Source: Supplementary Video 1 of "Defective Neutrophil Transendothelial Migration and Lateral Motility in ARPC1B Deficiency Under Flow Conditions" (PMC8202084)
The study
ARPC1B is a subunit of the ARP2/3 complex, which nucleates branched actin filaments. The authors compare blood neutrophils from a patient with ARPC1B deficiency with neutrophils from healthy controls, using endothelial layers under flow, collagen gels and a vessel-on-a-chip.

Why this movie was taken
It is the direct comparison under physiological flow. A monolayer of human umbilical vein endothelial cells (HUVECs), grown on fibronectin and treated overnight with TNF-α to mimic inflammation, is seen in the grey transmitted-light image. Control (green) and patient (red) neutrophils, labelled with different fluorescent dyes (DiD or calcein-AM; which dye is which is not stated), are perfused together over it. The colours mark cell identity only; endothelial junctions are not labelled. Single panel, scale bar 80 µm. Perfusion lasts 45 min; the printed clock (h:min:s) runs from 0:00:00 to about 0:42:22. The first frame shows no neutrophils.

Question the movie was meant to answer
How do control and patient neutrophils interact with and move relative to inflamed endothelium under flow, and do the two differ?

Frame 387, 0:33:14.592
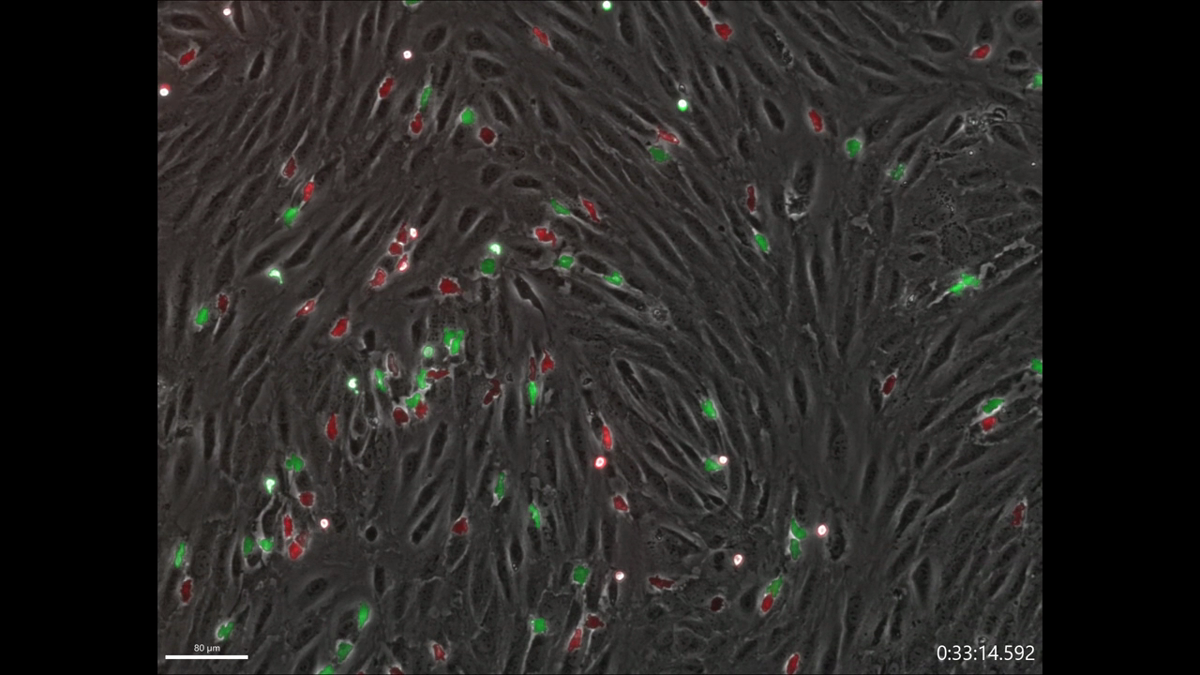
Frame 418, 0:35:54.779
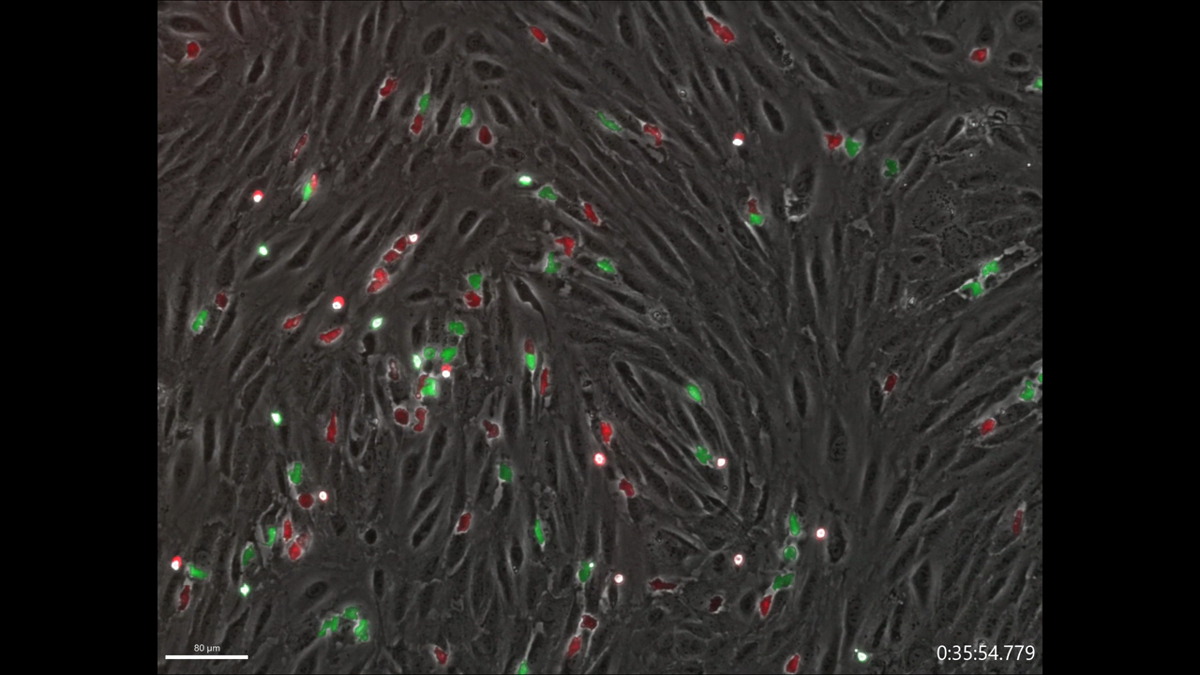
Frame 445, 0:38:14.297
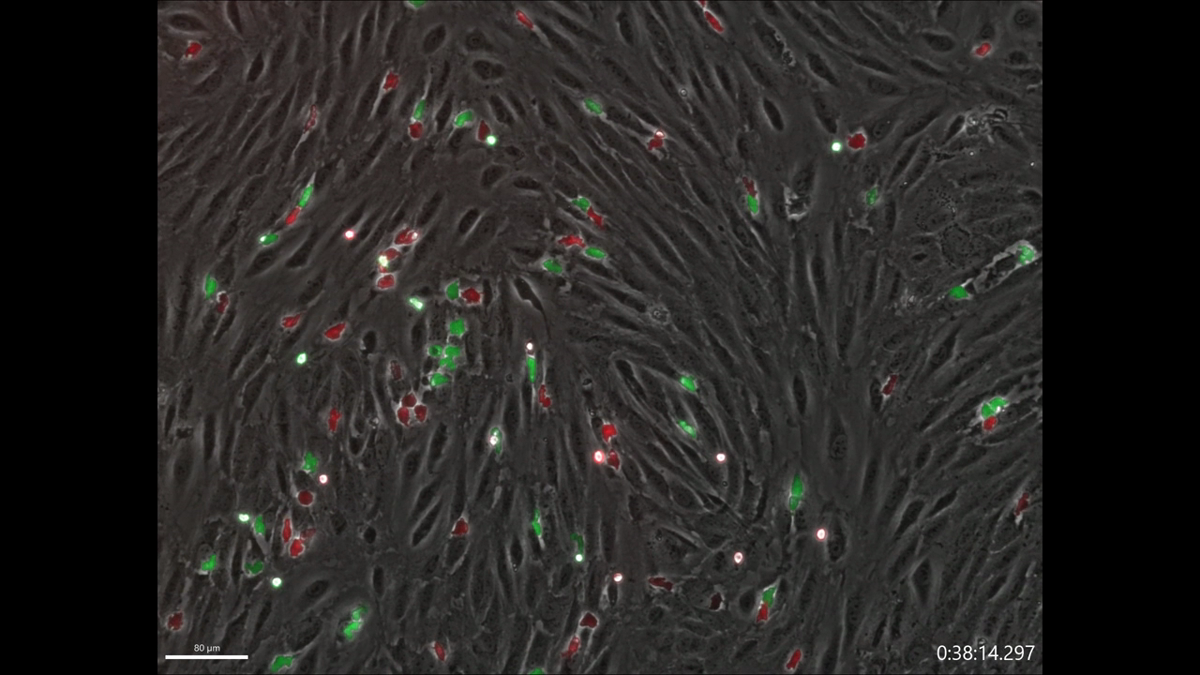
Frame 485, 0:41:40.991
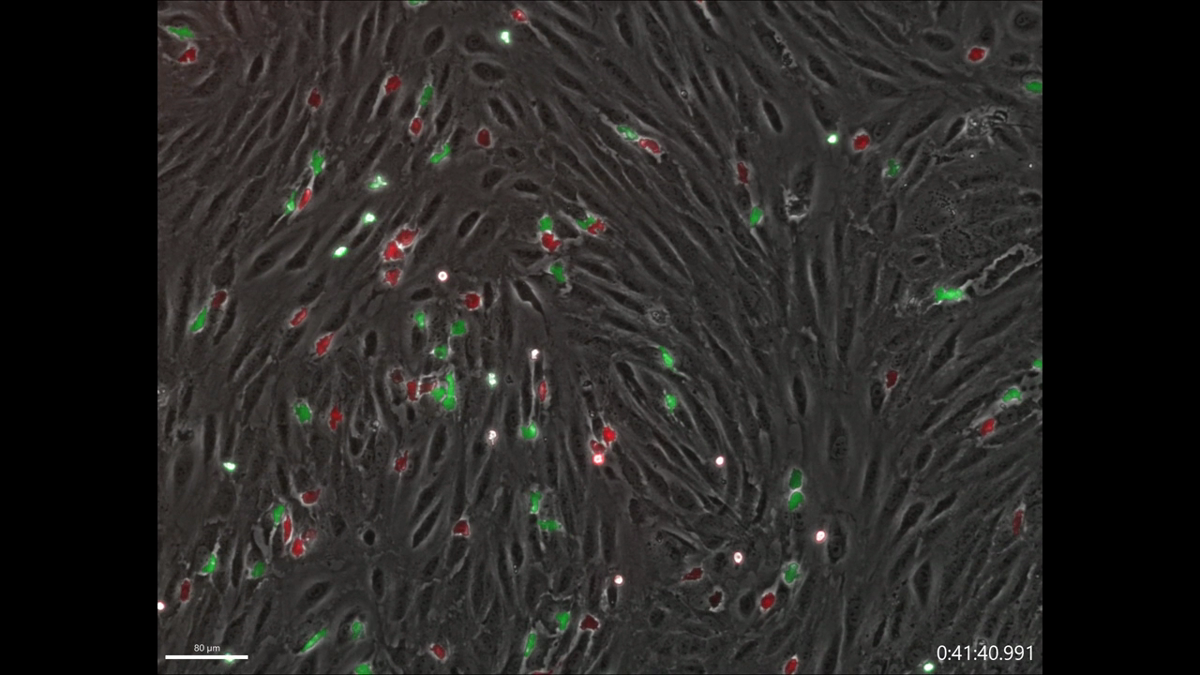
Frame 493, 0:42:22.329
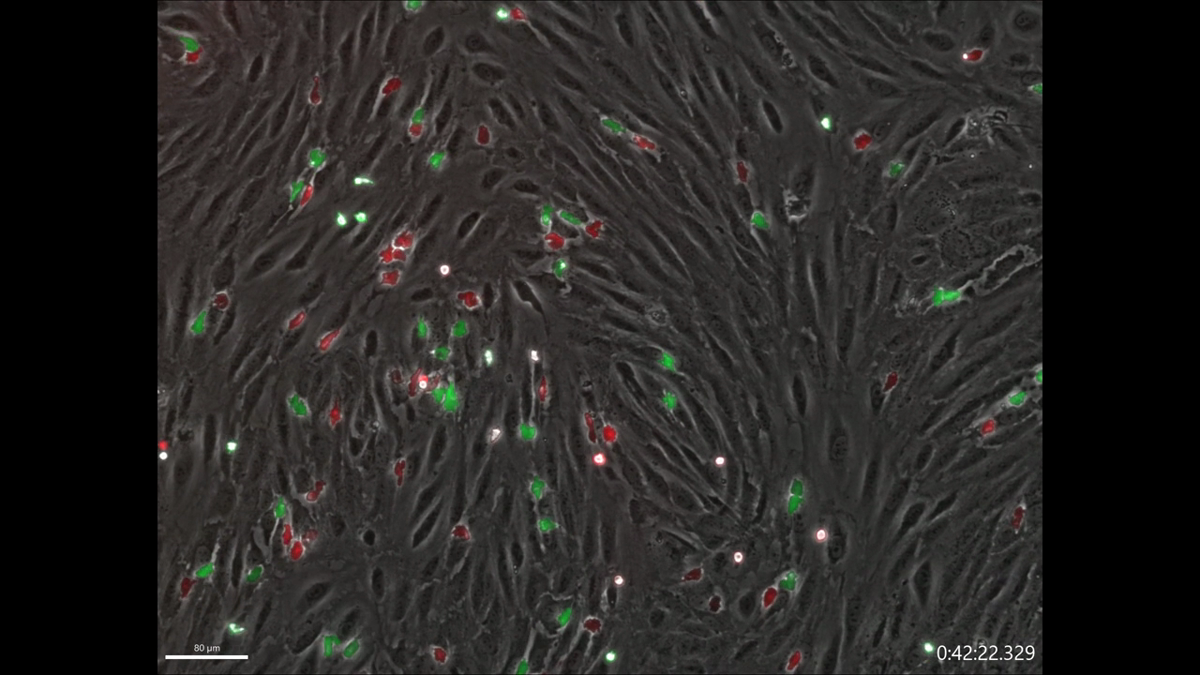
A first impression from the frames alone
Two dark patient cells become round and bright at about the time a control neutrophil presses against each. Seen: at 35:54 to 36:15 both patient cells are dark and flat. In one pair the control is already touching the patient cell. In the other it comes up to the patient cell between 36:15 and 37:27. By 37:27 to 38:14 both patient cells are compact and bright, and each then stays near its site while its control leaves. One control leaves along the HUVEC border against the flow, and the other creeps downstream. Known: neutrophils share exit sites, and neutrophils beneath an endothelium are tightly confined. Inference: an actively protruding control in the same narrow slot may push a weakly protruding patient cell back toward the lumen, or may reopen an exit pore it can retract through. Chance coincidence is possible, because pairs are common and only two events are clear.

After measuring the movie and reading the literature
Two patient neutrophils pop back above the endothelium
Three ARPC1B-deficient neutrophils under the endothelium turned back into bright round cells, as if returning to its upper surface, two of them beside a healthy neutrophil; healthy cells did this more often, and our tests gave no support for the idea that the healthy cell pushed them out.

The causal claim fails its tests, so that comes first. The first reader saw two patient neutrophils turn from dark and flat to bright and round beside a control, and suggested the control pushed them out. Prior contact preceded 1 of 3 patient reversals, where 0.47 was expected from those cells' own histories (p=0.43). Counting the image of emergence gives 2 of 3 (p=0.10). Perfusing patient cells alone, junction labels and z-stacks would be needed and are unavailable.

The sequence itself is real. Images are 20.7 s apart. In pair 1 a control stays 2-5 px from the patient cell for about five minutes before a bright bead appears at f442 and becomes a disc by f445. In pair 2 the bead appears in the same image in which the control arrives (f430), and the cell is fully bright one image later. Both remain bright to the end, as bright as resident luminal cells. The pair-2 control then turns bright too, which the first reader missed. Return to the lumen fits the authors' convention for reading layer, but is inferred.

History undermines the push. Pair 1's patient cell had already moved between the same two ends of its slot with the control 15-49 px away, so its retreat before the control is not evidence of force. Pair 2's patient cell had been 2 px from a control in four images without reversing. A third patient cell reversed with no contact in any tracked window.

Across the movie I found 3 patient and 11 control reversals, 1.1 and 4.5 per 1000 dark cell-frames (p=0.03). This is one movie and one donor, curated unblinded with unknown recall, so I do not claim a genotype difference.

Some results lean the other way. A frame-based comparison favours contact for patients (p=0.039), and 5 of 11 control reversals were in contact with a patient cell against 19% background (p=0.04). These are post hoc; the self-controlled version is weaker (3 of 7 against 1.33, p=0.11), and such an effect in controls would suggest shared sites rather than strong cells ejecting weak ones.

The source paper's figures and both supplementary figures show forward transmigration, tracks, collagen and markers, not reversal. Reverse transmigration is known; the nearest paper I opened, PMC8284598, describes protrusions into the lumen before full return. What remains new is small: three patient cells that appear to reverse without ARPC1B. Whether contact helps is untested.

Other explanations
1. Control pushes the patient cell out, or opens its pore (first reader). FOR: 2 of 3 patient cells emerge within about 3 px of a control; in pair 1 one acquisition after a 4-px advance; in pair 2 within the same 20.7 s as arrival. AGAINST: tests (a)-(d); pair 1's displacement also occurs without the control. About 0.12. Decisive test not possible here: patient cells perfused alone.
2. Shared weak junction attracting both. FOR: the pair-2 control emerges near the same place. AGAINST: one case; junctions unlabelled; untested. About 0.3, overlapping the best explanation.
3. Pure coincidence. Compatible with n=3. About 0.45.
4. Rounding, detachment or death without a layer change. AGAINST: brightness like luminal cells, stepwise bead, one control crawls away. Cannot be excluded without z-stacks. About 0.08.
5. Landing of a floating cell, or display artefact. AGAINST: the dark cell vanishes as a sub-cell bead of the same colour grows; drift 3.6 px or less. Under 0.03.

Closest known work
Nearest opened: PMC8284598 (passages): neutrophils in aged mouse venules send protrusions back into the lumen, then return fully. Same: order of events, resembling the bead. Differs: in vivo, wild-type actin, CXCL1/CXCR2 mechanism.
PMC4504024 (opened, passages): a sub-endothelial neutrophil re-enters the lumen; LTB4/elastase/JAM-C; cites Buckley 2006, Mathias 2006 and Woodfin 2011 (not opened).
PMC10407253 (opened, passages): earlier neutrophils promote adhesion of later ones at hotspots; forward direction.
PMC8167051 (opened, passages): HUVEC basolateral crawling; no reversal or pushing in the passages read.
PMC3608600 (opened; search words gave no match). PMC8437435 (abstract opening only): junctional hotspots.
PMC8202084 (opened): source; forward TEM only.
Left as new: only that 3 ARPC1B-deficient human neutrophils from one patient appear to do it. Contact-driven rTEM was not found in limited searches, and is not supported here either.

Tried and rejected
Two stricter screens missed or misassigned known events and were replaced by bright-track starts. Candidates that were landings or bright cells passing over dark ones (e.g. #0-8, 14, 16, 20, 22, 24, 25, 28) were rejected by eye. My earlier reading of pair 1's upward move as displacement by the control was dropped after a check. Not measured: same-genotype contact (touching cells merge) and flow direction, so 'against the flow' and 'downstream' are unverified. Back-tracks were automatic by mask overlap over up to 40 acquisitions; identity swaps are possible, and 4 control events had too short a history for the self-controlled test.

